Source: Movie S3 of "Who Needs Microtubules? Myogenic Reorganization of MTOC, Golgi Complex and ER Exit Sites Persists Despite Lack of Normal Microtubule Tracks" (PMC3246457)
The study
The authors use the mouse skeletal muscle cell line C2, which differentiates in culture from single myoblasts into multinucleated myotubes. They ask how the microtubule-organizing center, microtubules, Golgi complex and ER exit sites depend on one another during this change, using microtubule-altering drugs and live imaging of normal cells.

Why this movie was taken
It belongs to the live imaging of microtubule growth in myotubes; no drug treatment is described for it. Myoblasts were co-transfected with two plasmids and differentiated into myotubes. EB3-GFP (green) labels the growing plus ends of microtubules, seen as puncta. GalT-mCherry (red) marks the Golgi complex. Part of one myotube is shown in a single panel; the caption refers to a middle nucleus, and the three large dark ovals in a row are the nuclei. Confocal imaging at 37°C, one frame every 2 s; the printed clock runs from 0 to 902 s. No scale bar is shown.

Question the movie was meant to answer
Where do EB3 puncta start and travel in a myotube, and how do their starting points relate to the Golgi elements?

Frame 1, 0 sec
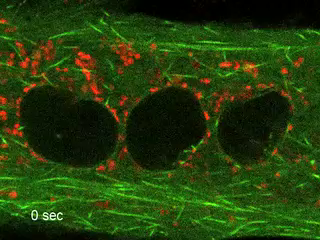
A myotube forms when myoblasts fuse, and as it differentiates it gives up the single centrosome as its main microtubule organizer. In other work on muscle, pericentrin and γ-tubulin move to the nuclear envelope, and the Golgi breaks up from one juxtanuclear ribbon into many small elements. EB3 binds the cap of recently added tubulin at a growing plus end and is lost when growth stops, so each comet reports a microtubule elongating now. Following comets back to where they first appear should show whether microtubules start at nuclei, at Golgi elements or elsewhere.

This myotube already has the differentiated layout. GalT-mCherry marks separate Golgi elements hugging all three nuclei and clustered in the cytoplasm, mostly along one flank of the nuclear row, with few in the other. Microtubules are growing throughout the cytoplasm: comets lie mostly along the cell's long axis in the lateral bands but point in varied directions among the Golgi clusters. The elongated streaks may be long EB3 caps, or partly EB3-GFP binding farther back along the microtubule.

Some comets touch Golgi elements, including at the first nucleus's rim. One frame cannot tell whether they began there, are passing by or merely overlap, and it gives no direction of growth.

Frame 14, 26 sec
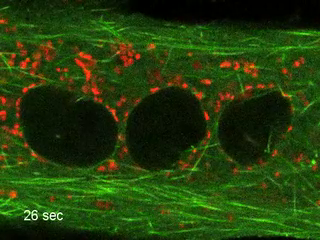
Microtubules keep growing through a Golgi array that hardly moves, and the gap between the middle and third nuclei shows two growth directions. At the middle nucleus's rim, EB3 already forms a small star around a Golgi element at 0 s. From about 6 s a plus end advances from it into the gap and reaches the third nucleus's edge by 14-16 s, as expected of growth away from a rim site. EB3 also lies in line with this filament on the notch side of the Golgi element, so the microtubule may instead have passed through. Golgi and envelope lie too close together here to separate. A second plus end does not come from the star: it emerges from the narrow part of the gap, crosses the first streak at about 10-12 s and reaches the lateral band by 20 s.

EB3 streaks also appear by about 18 s at the first nucleus's notch and beside a Golgi element on the third nucleus. Streaks in the lateral bands change but stay mostly lengthwise, probably guided by existing microtubules. The long, thin lines near the middle nucleus strengthen the idea that some EB3-GFP binds behind the growing tip.

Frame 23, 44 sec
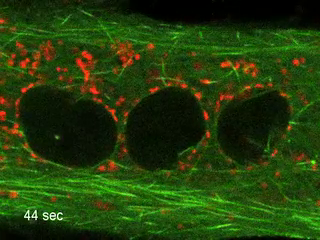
The star at the middle nucleus's rim yields another filament, this time along the nucleus rather than into the gap. From about 34 s an EB3 tip moves away from the same Golgi element along the notched edge and nears the notch by 40-44 s. The gap streaks fade meanwhile, which fits plus ends that stopped growing, lost EB3 or left the focal plane. Growth in two directions from one spot strengthens the case for a lasting nucleation site, though Golgi and envelope remain inseparable.

Similar sites appear elsewhere. On the middle nucleus's opposite edge, streaks meet in a branched figure near Golgi elements from about 36 s, and crossing streaks appear within the Golgi cluster by the third nucleus. At a cytoplasmic Golgi element between these nuclei, EB3 brightens from about 38 s and a short streak extends from it by 44 s. This fits a start at the Golgi with no envelope beside it, although growth through it is possible. Crossing filaments could mimic some of these. The Golgi elements barely move, so they could serve as fixed sites. Lateral-band growth continues lengthwise, with no obvious single origin.

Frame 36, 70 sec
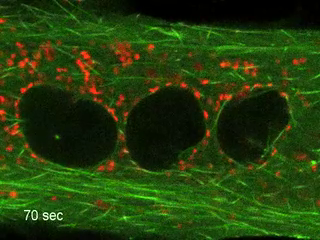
Plus ends leave the middle nucleus's rim on both sides. Facing the third nucleus, faint EB3 creeps by 44-46 s along the rim from near the earlier star toward the next Golgi element. From 48 s it continues past that element into the gap, and by 54-60 s it lies along the third nucleus's near edge. This plus end probably grew past the second Golgi element rather than starting there, and the neighbouring nucleus then deflected it. By 62-70 s EB3 fades from its rear.

On the middle nucleus's opposite edge, the branched figure gives way to growth. From 46 to 58 s a plus end advances lengthwise from above the rim Golgi elements toward the first nucleus. A start among those Golgi elements is plausible, but a filament entering from another focal plane could look the same.

The line that grew along the notched edge goes no farther than the notch, yet keeps EB3 until about 66 s. EB3-GFP therefore probably lingers along the microtubule after its tip stalls.

New streaks follow the third nucleus's far edge, between Golgi elements, and the middle nucleus's rim near the first. The Golgi elements still barely move.

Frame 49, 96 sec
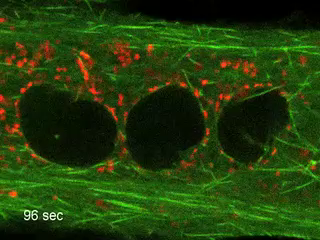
Microtubules here grow toward a fixed EB3 spot in the cytoplasm, so their convergence on it does not mark a starting point. The spot lies next to a Golgi element beyond the third nucleus and has stayed there since the movie began, so it is not a travelling comet. One plus end leaves a Golgi element near the third nucleus's edge at about 64-72 s and nears the spot by 86-90 s. Another advances lengthwise past the nucleus from about 74 s and arrives by 94-96 s. A third grows the opposite way, from beyond the spot inward to the third nucleus's far edge at 84-92 s. The spot could be a capture point, a crossing, an EB3-GFP aggregate or a nucleation site that is not yet showing outgrowth. In the lateral band, streaks abut two isolated Golgi elements by about 88-96 s, weakly supporting Golgi-associated starts.

Nuclear rims stay active. From 84 s, EB3 lines run along the first nucleus's rim beside a Golgi pair, and by 96 s a streak follows the middle nucleus's Golgi-lined rim and extends past it into the cytoplasm. The Golgi elements remain nearly fixed.

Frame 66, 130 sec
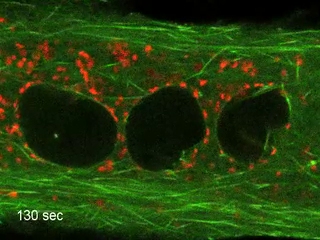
Microtubules grow both away from and toward Golgi-lined nuclear rims. By about 112 s an EB3 streak runs from the rim Golgi elements at the middle nucleus's crest, and its leading end reaches the lateral band by 124-130 s. Rim-associated growth may thus feed that array, although the streak's true start is uncertain.

The plus end that grew inward to the third nucleus's far edge seems to turn there. From about 102 s its EB3 bends along the edge toward a Golgi element just outside the nucleus and reaches it by 110-112 s. This EB3 arrives at the Golgi rather than leaving it, which shows why contact alone cannot identify a start site.

On the third nucleus, EB3 brightens beside the corner Golgi element by 112 s, then becomes a strong line curving along the far rim. The envelope probably guides this growth, but could also be its source.

The stationary cytoplasmic spot outlasts the streaks that reached it, so it is not just their crossing; it may be a quiet nucleation site or an EB3-GFP aggregate. The Golgi elements shift only slightly.

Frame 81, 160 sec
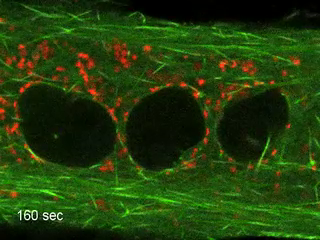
The persistent cytoplasmic spot beyond the third nucleus first receives a microtubule and then appears to launch one. From about 134 s a plus end leaves a Golgi element near the nucleus's edge and reaches the spot by 142-144 s. From about 150 s a different streak emerges at the spot and lengthens away from it across the cell's long axis, and it is still growing at 160 s. New outgrowth at one fixed point argues against an inert EB3-GFP aggregate, though a filament passing through remains possible.

Growth from between nuclei also reaches the lateral band. EB3 appears near Golgi elements between the first and middle nuclei by about 136-140 s and extends into the band by about 150 s. Along the third nucleus, EB3 brightens in a line past the lower rim from 144 s, and its tip passes a rim Golgi element into the cytoplasm by 158-160 s.

One counterexample is a branched EB3 figure in a lateral band from 150 s, with no Golgi element at its centre; filaments may simply cross there. The Golgi elements barely move.

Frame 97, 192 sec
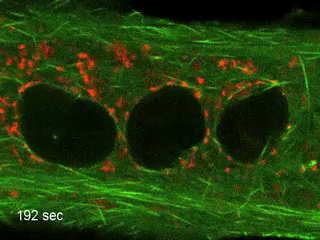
The persistent cytoplasmic spot beyond the third nucleus now gives the strongest evidence for a non-nuclear start site. The streak that emerged there lengthens steadily, covering more than the third nucleus's length in about half a minute. It reaches the opposite lateral band's edge by about 184-192 s as EB3 fades near its base. The minus end is probably anchored at or near the spot and its neighbouring Golgi elements, though passage through it cannot be excluded.

A similar site seems to switch on at the third nucleus's tip: EB3 appears beside the end rim Golgi element by 170 s, brightens by 176 s, and becomes a star with streaks along the rim and outward by 192 s. Golgi and envelope remain inseparable there.

Growth also runs inward. From about 172 s a plus end crosses the cytoplasm to the Golgi element on the third nucleus's far edge and passes it by about 184-188 s, so EB3 beside that element did not start there.

The notches of the first and third nuclei become shallower. All three nuclear cross-sections enlarge together, so a slow focal shift probably contributes. Golgi elements stay nearly fixed.

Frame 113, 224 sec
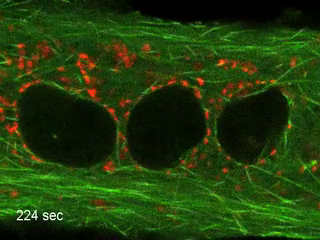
Rim-associated microtubules are again growing outward, and the gap between the first and middle nuclei shows the path most clearly. EB3 appears beside the first nucleus's rim Golgi elements by about 214 s and lengthens along the envelope. By 224 s it runs straight on where the nucleus curves away, toward the lateral band. This suggests that the envelope steers the plus end without holding it, but whether Golgi or envelope anchors the minus end remains unresolved.

On the first nucleus's opposite flank, a streak from near the rim Golgi elements already slants into the lateral band, and EB3 fades at the rim by 224 s, consistent with rim growth joining that array.

The third nucleus's tip remains active: its star gives way to a long oblique streak reaching toward the band by 224 s, and EB3 lengthens along the far edge past a rim Golgi element. The long streak traced to the persistent spot advances slightly until about 202 s, then disappears by 208 s, so its plus end probably stopped growing or left focus. The spot persists, and Golgi elements barely move.

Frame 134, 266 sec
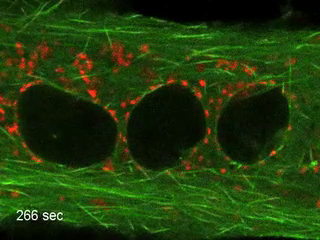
A plus end grows visibly away from the third nucleus's far edge and again suggests that the envelope guides microtubules without holding them. By 238 s, EB3 runs from the rim Golgi element along the envelope. By 244 s it continues straight past the nucleus's corner, and by 252 s its tip reaches an isolated Golgi element beside the lateral band. It advances no farther by 260 s and has dimmed by 266 s, so growth probably paused or ended there. EB3 still marking much of the filament after the tip stalls again suggests binding along the lattice. The rim Golgi element is a strong candidate start: the streak on its other side runs the opposite way, and by 226-238 s a faint line continues from it toward the Golgi elements beside the persistent spot. Two plus ends leaving one point in opposite directions are hard to explain by a single microtubule passing through, although Golgi and envelope remain inseparable.

Another line along this nucleus's Golgi-lined edge extends beyond the same corner from 232 to about 252 s. By 266 s a short streak appears beside the corner Golgi, and another leads from the persistent cytoplasmic spot, consistent with reuse of that site. Golgi elements barely move.

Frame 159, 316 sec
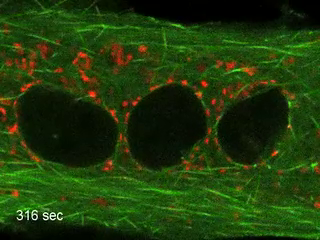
The third nucleus's rim sends a plus end into the lateral band, again after a run along the envelope. EB3 first strengthens beside one rim Golgi element at about 284 s, spreads along the envelope to the next by 286 s, then leaves the nucleus at a steep angle. Its tip reaches the band by about 296-300 s and stalls, and EB3 fades from the rim end by 316 s. The filament therefore did not start at the Golgi element where it departs. The earlier element is a better candidate, but Golgi and envelope remain inseparable.

The middle nucleus behaves similarly on its Golgi-rich flank: EB3 lies along the rim beside Golgi elements at 274 s, then nearly parallel streaks extend into the cytoplasm by 282-292 s before fading at the rim. Crossing streaks appear briefly among the Golgi elements at its notch.

On the third nucleus's far edge, an EB3 focus brightens from about 276-282 s, and by 316 s a line runs from it past a rim Golgi element. From about 308 s a streak beside the persistent cytoplasmic spot lengthens toward this nucleus, its tip moving away from the spot, consistent with repeated use.

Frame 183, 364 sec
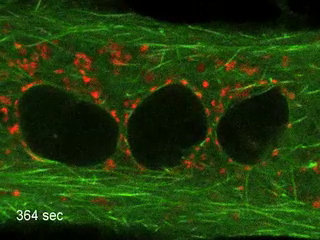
The first nucleus's rim steers a microtubule without clearly starting it. From about 326 s a plus end advances from the cytoplasm below the row of rim Golgi elements and meets the envelope where that row ends by about 340 s. It follows the envelope, then slants into the lateral band by 352-360 s. By 364 s the oblique part has dimmed while EB3 is strong beside the rim Golgi elements, probably because another microtubule is growing there. A small branched EB3 figure near the slanting filament's tip has no Golgi element at its centre and may be a crossing.

The third nucleus exchanges growth with the cytoplasm in both directions. EB3 below its far-edge Golgi element shifts toward one lateral band from about 340 s, reaching it by 356-364 s. From about 342 to 357 s another plus end grows inward, ending at a Golgi element just outside this nucleus. By 354-364 s a streak lengthens outward from the far-edge rim Golgi element, and EB3 lines run among Golgi elements on the nucleus's opposite edge.

A brief EB3 star at 332 s between the first and middle nuclei lacks a clear Golgi partner. The persistent spot and the Golgi array hardly move.

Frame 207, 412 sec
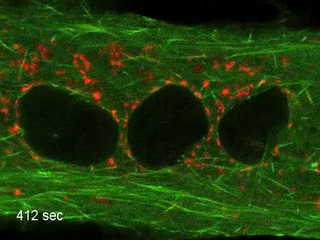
Microtubules now grow beside Golgi clusters well away from the envelope, which makes a Golgi-associated start more plausible. At 380 s, an EB3 streak lies against the ring-like cluster above the first nucleus. By 388-396 s it has moved obliquely toward the gap before the middle nucleus, as expected of an outward-growing plus end. By 388 s another streak leads sideways from the neighbouring cluster and stays there through 404 s, then dims. Neither start is fully resolved, so growth through the clusters remains possible.

Nuclear sites remain active. EB3 extends from the third nucleus's far edge toward the lateral band, forming a long oblique line by 396-404 s that breaks into shorter pieces by 412 s. Part overlies the nuclear margin, so this microtubule probably runs over the sloping envelope. At the first nucleus, the earlier rim line fades by about 388 s, while EB3 appears beside a different rim Golgi element by 404-412 s, so activity shifts between sites. The Golgi array and persistent spot barely move.

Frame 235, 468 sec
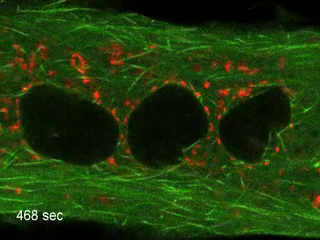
The third nucleus's far edge becomes more indented where EB3 filaments had overlain its margin. The edge loses its roundness gradually, the fold sharpens by about 450 s, and by 468 s angled EB3 lines follow it, one reaching a rim Golgi element. Microtubules may be pressing on or simply occupying an envelope groove. All three nuclear cross-sections shrink slightly over the same interval, so a slow focal shift over the sloping surface probably accounts for part of the change. EB3 brightens along the same rim from about 426 s, in two bright foci.

Growth at the first nucleus shifts around its lower rim: EB3 lies beside Golgi elements at 440 s, slants into the cytoplasm by 450-458 s, and is replaced by a lengthwise streak by 468 s. A long EB3 line also curves from the middle nucleus's notch Golgi into the lateral band, direction unresolved.

In that band, a filament abuts an isolated Golgi element at 422-430 s, but its far tip does not advance, so it is weak evidence for a Golgi start. The Golgi array stays nearly fixed.

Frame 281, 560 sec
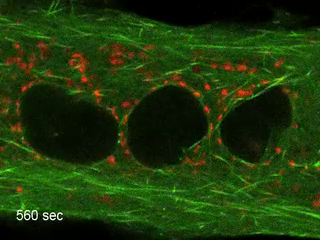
The third nucleus's Golgi-lined edge now sends growth both ways. From about 530 s a plus end runs down this edge toward the gap beside the middle nucleus and enters the gap by about 546-560 s. EB3 also strengthens along the upper part of the edge and past the corner into the cytoplasm by 560 s. The edge itself, with its Golgi elements, is therefore a better candidate source than the gap, although filaments may pass along it from elsewhere. EB3 also lies on and below a Golgi element on the gap's other side from about 532 s, a separate possible start.

On the far edge, EB3 runs from the fold through the rim Golgi element into the cytoplasm at 484 s, then clears. The indentation outlasts those lines, so they are probably not what holds it. The first nucleus also indents on its Golgi-rich flank from about 484-498 s, with EB3 beside the dent by 560 s; a focal shift could contribute.

One Golgi element departs from the fixed pattern. It appears beside a stationary neighbour by 498 s and moves toward the persistent spot, which EB3 streaks nearly join to it by 560 s. Motor transport along microtubules is plausible. A branched EB3 figure at the cell margin has no Golgi partner.

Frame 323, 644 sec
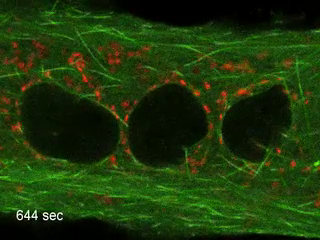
The persistent spot beyond the third nucleus launches another microtubule, the clearest growth yet from a non-nuclear site. A short EB3 streak projects from it early in this interval and begins to lengthen at about 596 s. The tip then advances across the cell's long axis, passing the nucleus's end and reaching the opposite lateral band's edge by about 624-630 s, and EB3 near the spot fades afterwards. A second streak links the spot to a Golgi element on the side toward the nucleus from about 604 s, its growth direction unresolved. This repeat of the 192 s event strongly supports a reused nucleation site, though the spot's link to its Golgi neighbours remains unproven. The mobile Golgi element has stopped short of the spot.

The third nucleus's Golgi-lined edge also sends plus ends past its corner to the lateral band by about 602-616 s, then quiets. At the first nucleus, an EB3 line lengthens along the Golgi-rich flank from 602 s and enters the gap beside the middle nucleus by about 640 s, again consistent with envelope guidance. Its dent has smoothed, so that shape change was reversible or partly focal, while the third nucleus's fold persists.

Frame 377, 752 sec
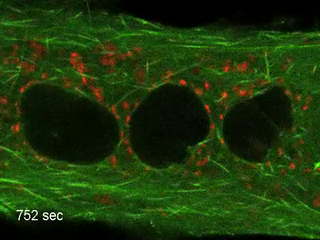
The first nucleus's lower rim feeds the lateral band. At 680 s an EB3 line lies along the envelope beside a rim Golgi element; by 698 s EB3 slants off the rim into the band. This fits a plus end that followed the envelope and then left it, though its start is unresolved. An EB3 streak near the middle nucleus's rim Golgi elements at 698 s similarly lies farther from the rim by 716 s.

The middle nucleus's notch is active again: EB3 concentrates there by 698 s, and by 752 s a line runs from it past neighbouring Golgi elements. Repeated growth there strengthens the case for a lasting site.

The third nucleus's fold persists after the crossing filaments at its edge clear, and from 680 s a faint line continues it across the nucleus, probably an envelope groove.

A star-like EB3 figure in the Golgi-rich side's lateral band at 698-716 s has no Golgi partner, so it may be a crossing or a Golgi-independent start. The persistent spot remains, and most Golgi elements barely move.

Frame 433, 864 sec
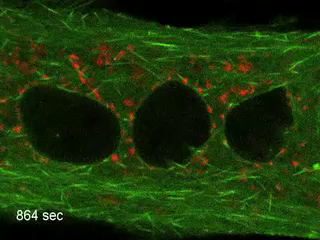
The first nucleus's envelope guides growth around its end, away from the lower rim. EB3 first gathers beside the lower rim Golgi elements at 770-790 s. From about 796 s a plus end advances from there along the nucleus, and by 808-816 s it has passed the Golgi element at the nucleus's end, before fading by 846 s. A second piece extends from the same lower group toward the lateral band by 826-844 s. Growth in opposite directions makes this group a plausible start site, with Golgi and envelope still inseparable. EB3 then marks the rim beside another Golgi element, toward the middle nucleus.

The middle nucleus's notch is again a source: from about 816 s an EB3 line lengthens from its Golgi cluster, and its tip reaches the gap beside the third nucleus by 838-846 s before the line disappears.

On the third nucleus, a plus end runs along the Golgi-lined edge toward that gap by about 820 s, as the edge straightens and the cross-nuclear groove vanishes. Microtubules might reshape the envelope, but a focal shift could explain both; the far-edge notch remains.

By 864 s the persistent spot carries another streak, consistent with reuse. Most Golgi elements barely move.

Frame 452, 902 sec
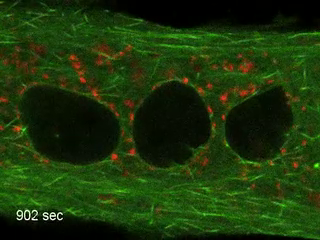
The third nucleus's envelope again guides microtubule growth between Golgi elements. EB3 sits beside a Golgi element on the rim facing the middle nucleus. By 884 s it extends along the envelope, and by 890-902 s the line rounds the lower rim to further Golgi elements. On the far edge, a streak lengthens from the notch into the cytoplasm by 876 s, then EB3 fades and the notch smooths by 902 s. The smoothing may be real or a slight change of focal plane. Streaks also fan out past the nearby rim Golgi element.

Other sites switch on: EB3 strengthens along the first nucleus's flank to the Golgi row above it, and from about 872 s two streaks extend beyond the row into the cytoplasm. An EB3 star forms beside this nucleus's end rim Golgi element by 896-902 s. A branched figure in the lateral band again lacks a Golgi partner.

Overall, the movie supports repeated growth from Golgi-lined envelopes and the persistent cytoplasmic spot. It also shows plus ends arriving at rims, Golgi elements and the spot from elsewhere. It cannot separate Golgi from envelope nucleation at the rims or exclude Golgi-independent starts.

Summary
This myotube grows microtubules from many dispersed places, with no single dominant organizer visible. Throughout 0-902 s, EB3-GFP streaks appear and vanish within seconds to tens of seconds, while GalT-mCherry elements hardly move on that timescale. Over the whole movie some shift slowly: the middle and third nuclei carry their rim Golgi with them, and one cytoplasmic cluster drifts by about a sixth of a nuclear length. Plus ends leave Golgi-lined rims: one crosses from the middle nucleus to the third at 48-60 s, others leave the third nucleus at 238-252 and 284-300 s, and the middle nucleus's notch sends one out at 816-846 s. Many follow the envelope, then continue past its curve into the lateral bands, where growth is mostly lengthwise, probably along existing microtubules. Traffic also runs inward: plus ends reach the third nucleus's edge from the cytoplasm (84-92, 172-188, 342-357 s) and reach a stationary spot beyond it (74-96, 134-144 s). That spot also sends plus ends outward at 150-190 and 596-630 s. Long EB3 streaks that outlast tip advance suggest some binding along the lattice.

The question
The movie answers partly. Many EB3 streaks first appear beside Golgi elements on nuclear rims, then travel along the envelope, across gaps between nuclei or into the lateral bands. The best start sites are those where plus ends leave one point in different directions or repeatedly: the third nucleus's far-edge Golgi element (212-252 s), the middle nucleus's rim and notch (6-60, 816-846 s), the first nucleus's lower rim group (796-844 s) and the cytoplasmic spot. Growth away from nuclei is also seen, less certainly, at Golgi clusters (372-396 s). However, several plus ends arrive at or pass Golgi elements, so contact alone does not identify a start. At the rims, Golgi and envelope cannot be separated, and filaments may enter from other focal planes. Some growth, especially in the bands, has no visible Golgi partner. Both candidate sources have support in other muscle work: microtubules nucleate at the myotube nuclear envelope through nesprin-1 and Akap450 [PMC5640514], and at static Golgi elements in mature fibres [PMC6759837].

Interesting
1. The persistent EB3 spot, present from 0 s, may be a leftover centrosome or a compact non-nuclear organizer. Repeated outward growth makes an organizing role fairly likely, but plus ends also end there, so it may capture microtubules too; its identity is unknown. Staining the same cell for centrin, pericentrin and γ-tubulin, then ablating the spot by laser in live cells, would test this.

2. Nuclear indentations come and go: the third nucleus is deeply notched until about 150 s, rounder at 200-340 s, notched again around 560 s and smoother by 902 s. The cross-sections of all three nuclei grow and shrink together, and the third nucleus is rounder when they are large. A slow focal shift is therefore the simplest explanation for much of this; microtubule forces remain possible. Fast z-stacks with a lamin marker, with and without nocodazole or LINC disruption, would separate them.

3. Plus ends hug the envelope, then leave it along a straight path. This suggests steering by a curved surface or weak attachment, with moderate confidence in the steering. Three-dimensional EB3 tracking with an envelope marker, comparing normal and nesprin-depleted myotubes, could separate these.

